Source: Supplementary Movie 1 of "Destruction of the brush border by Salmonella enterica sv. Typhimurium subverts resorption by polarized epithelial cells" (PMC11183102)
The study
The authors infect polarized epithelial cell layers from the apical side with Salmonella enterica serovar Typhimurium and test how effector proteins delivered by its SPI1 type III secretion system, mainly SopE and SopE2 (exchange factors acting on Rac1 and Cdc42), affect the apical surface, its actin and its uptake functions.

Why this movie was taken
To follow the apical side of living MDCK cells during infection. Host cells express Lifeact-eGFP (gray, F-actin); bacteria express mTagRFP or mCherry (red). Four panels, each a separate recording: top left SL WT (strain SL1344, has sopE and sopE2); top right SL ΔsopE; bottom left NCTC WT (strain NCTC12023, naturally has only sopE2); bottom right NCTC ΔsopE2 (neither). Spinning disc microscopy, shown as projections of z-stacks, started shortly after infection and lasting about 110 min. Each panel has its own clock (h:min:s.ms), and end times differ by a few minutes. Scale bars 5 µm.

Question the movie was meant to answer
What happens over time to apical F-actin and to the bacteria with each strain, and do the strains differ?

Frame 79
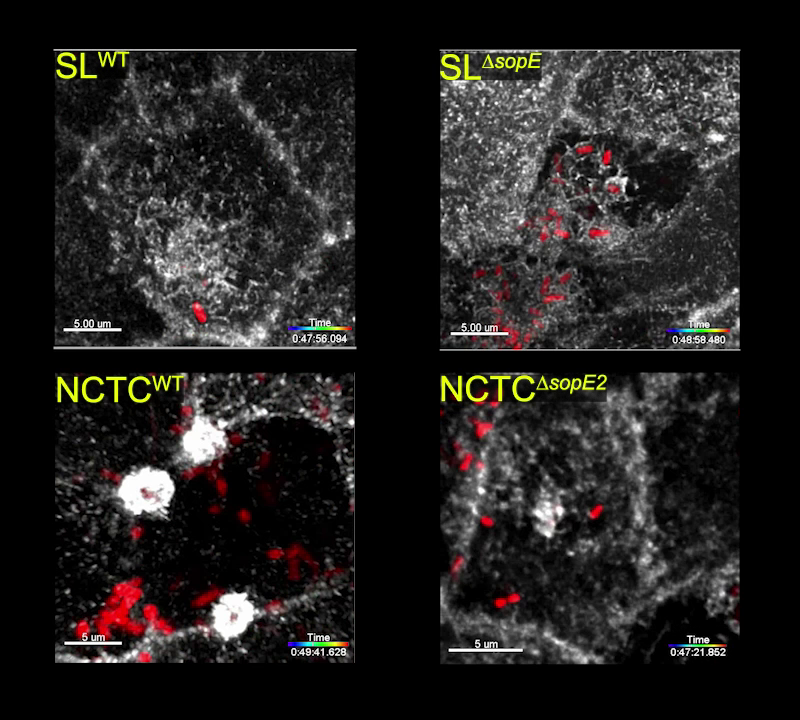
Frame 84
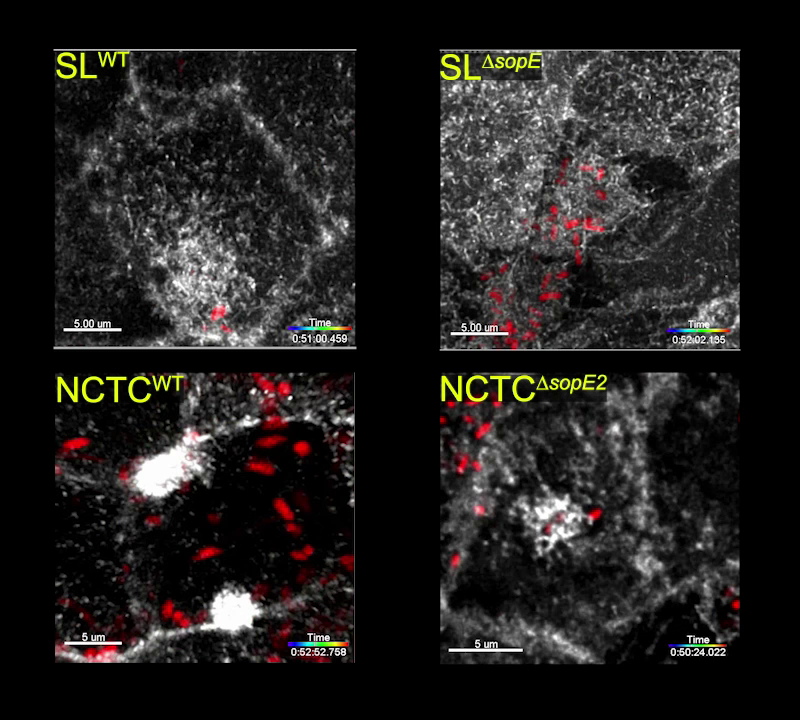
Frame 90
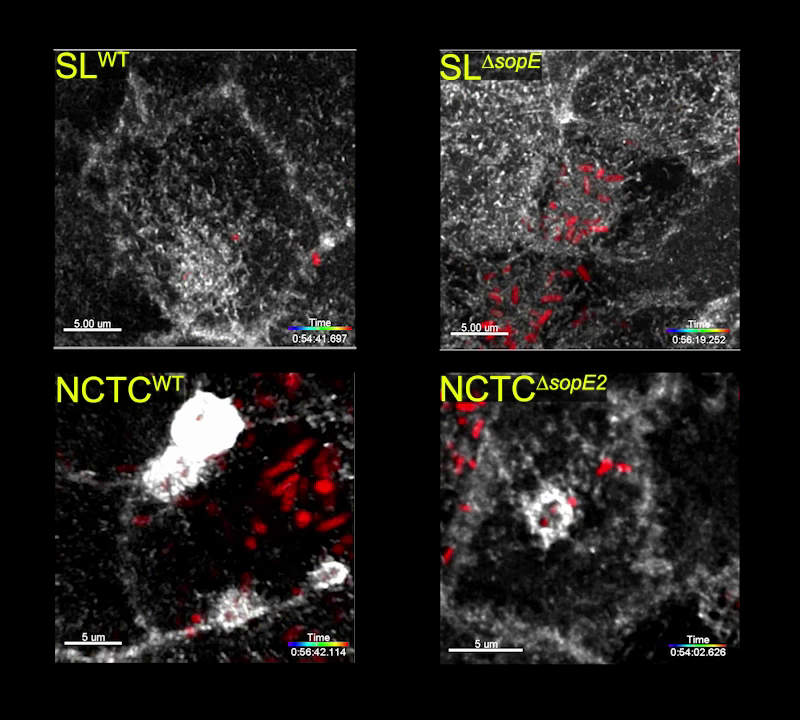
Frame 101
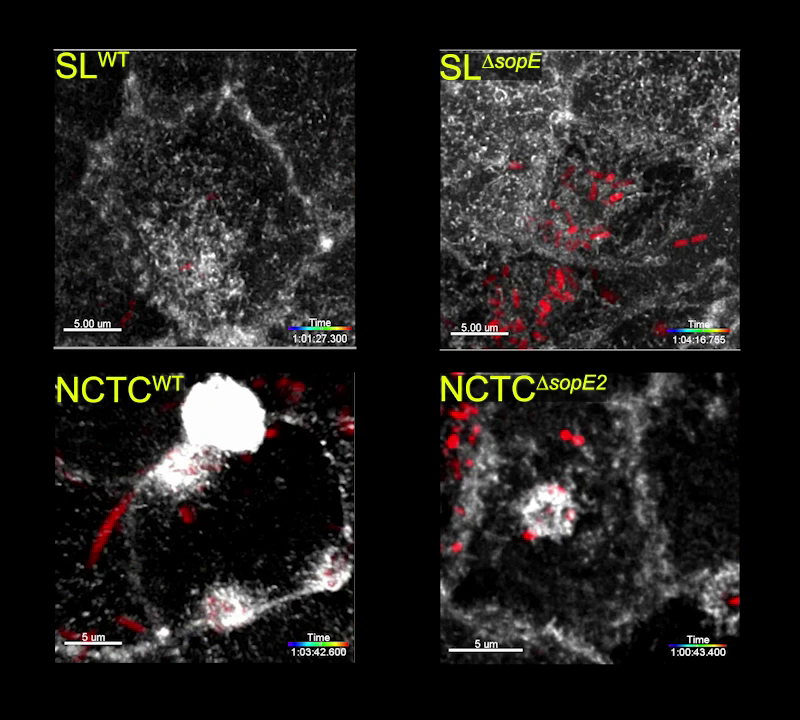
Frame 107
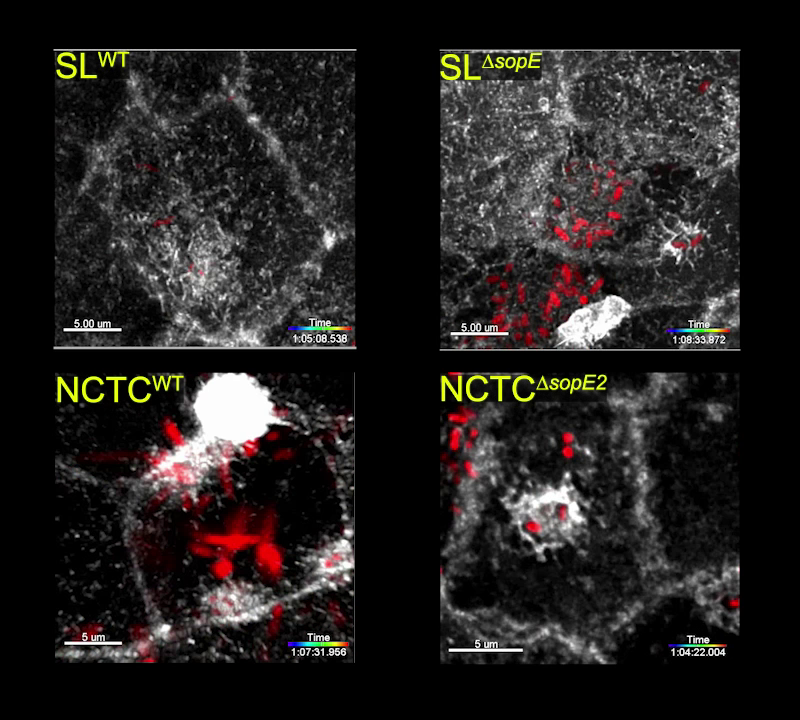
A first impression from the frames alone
Slow, hour-long actin cup that catches extra bacteria and then fills in, without SopE or SopE2. Seen: actin gathers around a rod that has been nearly stationary since about frame 45. It becomes a lacy mesh, then a ring of about 4 to 5 µm with a cleared centre. Rods at the rim end up inside it, and it narrows into a solid mesh near 3.5 µm as the bacterial signal fades. Known: other SPI1 effectors can support some entry without SopE or SopE2. Inference: weak, sustained signalling opens a cup but limits closure, so the structure acts as a long-lived trap rather than a ruffle burst. The unsolved part is why it stays nearly constant in size for many minutes while the SL WT ruffle collapses within about five.

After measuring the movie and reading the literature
Actin ring outlives one bacterium, gathers more
When Salmonella lacked both SopE and SopE2, one actin ring on the surface of one infected kidney cell, about 4-5 µm wide, lasted nearly an hour while at least three more bacteria joined it, and late on it shifted towards the last of them.

First, what could not be tested: the movie is a projection, so whether the ring is a cup and whether bacteria are inside the cell remain open; no effector deletions beyond those shown are available; and three arrivals are too few to show that arrivals cause growth.

Salmonella normally enters epithelial cells by injecting proteins that make the host surface ruffle. The strain in the bottom right panel has neither of the two main exchange factors, SopE and SopE2, and the paper says it produces only short, thin filaments near bacteria. In one cell the movie shows more. A rod settles; actin thickens around it from about frame 70, is bright by frame 78, and forms a ring or mesh still present at the last frame, at least 57 min later. Background actin falls while the ring brightens, so this is not display gain.

The first reader's outline is right, but the ring is not constant in size. It holds at 3.9 µm for about ten minutes, grows to about 5 µm, then shrinks to about 3.5 µm. At least three further rods join. Growth begins as the second joins; the first arrived during the plateau, and the third brought only slower shrinking. Late on, the ring moves vertically by 33 pixels onto the nearly still third rod, against 4-6 pixels of border drift. For the second rod the ring first moved away and then back; from the first it moved away.

I favour serial renewal by new bacteria over one weakly driven cup that cannot close, at about 0.5 against 0.3. Persistence is not a signature of this strain: the other measurable ΔsopE2 focus faded in 18-33 min although it too held several rods, whereas an NCTC WT focus, with SopE2, stayed bright for roughly 40 min or more, and SL WT's fast ruffle left actin behind. That SipA or SopB drives the ring is inferred from single-effector experiments.

Figure 3 arrows this same focus but stops at 49:11, before the ring matures. Fixed cells of this strain at 60 min show no ring, and photobleaching shows no significant change, so the ring may be rare. An AFM image shows a rimmed pit, suggestive only. Cooperative entry at existing ruffles is well established in SopE-driven HeLa infections lasting minutes. This is a new case of a known kind, n = 1; the late shift, clear for one of three joiners, would need more foci, z-stacks and inside/outside staining.

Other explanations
1. Long-lived cup whose closure is limited by weak signalling (first reader). For: slow onset, at least 57 min life; two of three arrivals gave no prompt growth. Against: size is not constant; the other measured ΔsopE2 focus was short; the NCTC WT top focus, which has SopE2, stayed bright for about 63 frames (73-136, roughly 40 min; 73-161 at the lower threshold), so persistence is not a mark of lacking SopE2. Likelihood about 0.3.
2. Flat apical actin web rather than a cup. For: mesh texture, radial filaments, late solid mesh. Against: cleared centre with rods inside at frames 86-96 and 112-150. Projection only, so untested. About 0.4; compatible with serial renewal or rival 1.
3. Bacteria persist on the surface with actin beneath them and no uptake. Untested; dimming of red is confounded. About 0.15.
4. 'SL WT collapses within five minutes' as the contrast. Partly misleading: the tall ruffle lasts about frames 21-26, but dense actin remains to frame 42 at the higher threshold, and area stays raised to about frame 112 at the lower one, whose baseline is already high.
5. Display, drift or splice artefact: about 0.02 for the ring; drift could account for the horizontal, not the vertical, part of the late shift.

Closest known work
Nearest: PMC3406100 (opened, passages): multiple bacteria dock to and enter at an existing ruffle; more docked bacteria are argued to enlarge it and recruit more. Same: late arrivals at an actin structure. Differs: HeLa, SopE-driven ruffles within 5 min, 9 min infections. Left as new: one hour-long focus without SopE/SopE2, and one late shift towards the last arrival.
PMC11183102 (source, opened): same focus up to 49 min; later life left out.
PMC10018140 (opened, passages): same lab and cells; sipA, sopB or sopE2 alone restore some invasion of Δ5, with limited actin for sopE2. No long ring in the passages read.
PMC3167892 (opened, passages): NCTC 12023 makes smaller ruffles in MDCK, and absence of SopE goes with smaller, slower ones; 15 min infections.
PMC7224572 (opened, passages): SipA-dependent discreet entry in mouse gut, without large ruffles and not favouring cooperative invasion; here several bacteria share a focus.
PMC1885946 (abstract only): SipA delivery continues after entry. PMC5023170 (abstract only): SipA-driven entry of HeLa needs Spire1/2.

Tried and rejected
A first ring tracker started too early and wandered to another focus; replaced by one started at frame 78. Phase correlation for drift failed on the installed library; template tracking used instead; its bottom-border measure is pinned at the crop edge and ignored. 'Nearly constant size' rejected. 'Rods drawn inward' rejected for rod C; for B the rod is static but the ring first moves away. 'The ring re-centres on each newcomer' rejected: 1 of 3 clear. 'Each arrival makes it grow' rejected: 1 of 3 followed at once by growth. Bacterial fading as proof of uptake rejected. 'Persistence is special to ΔsopE2' rejected, as an NCTC WT focus also persists and another ΔsopE2 focus does not; the same area measure detects the short SL WT burst (peak at frames 24-25, 22-42 at the higher threshold).

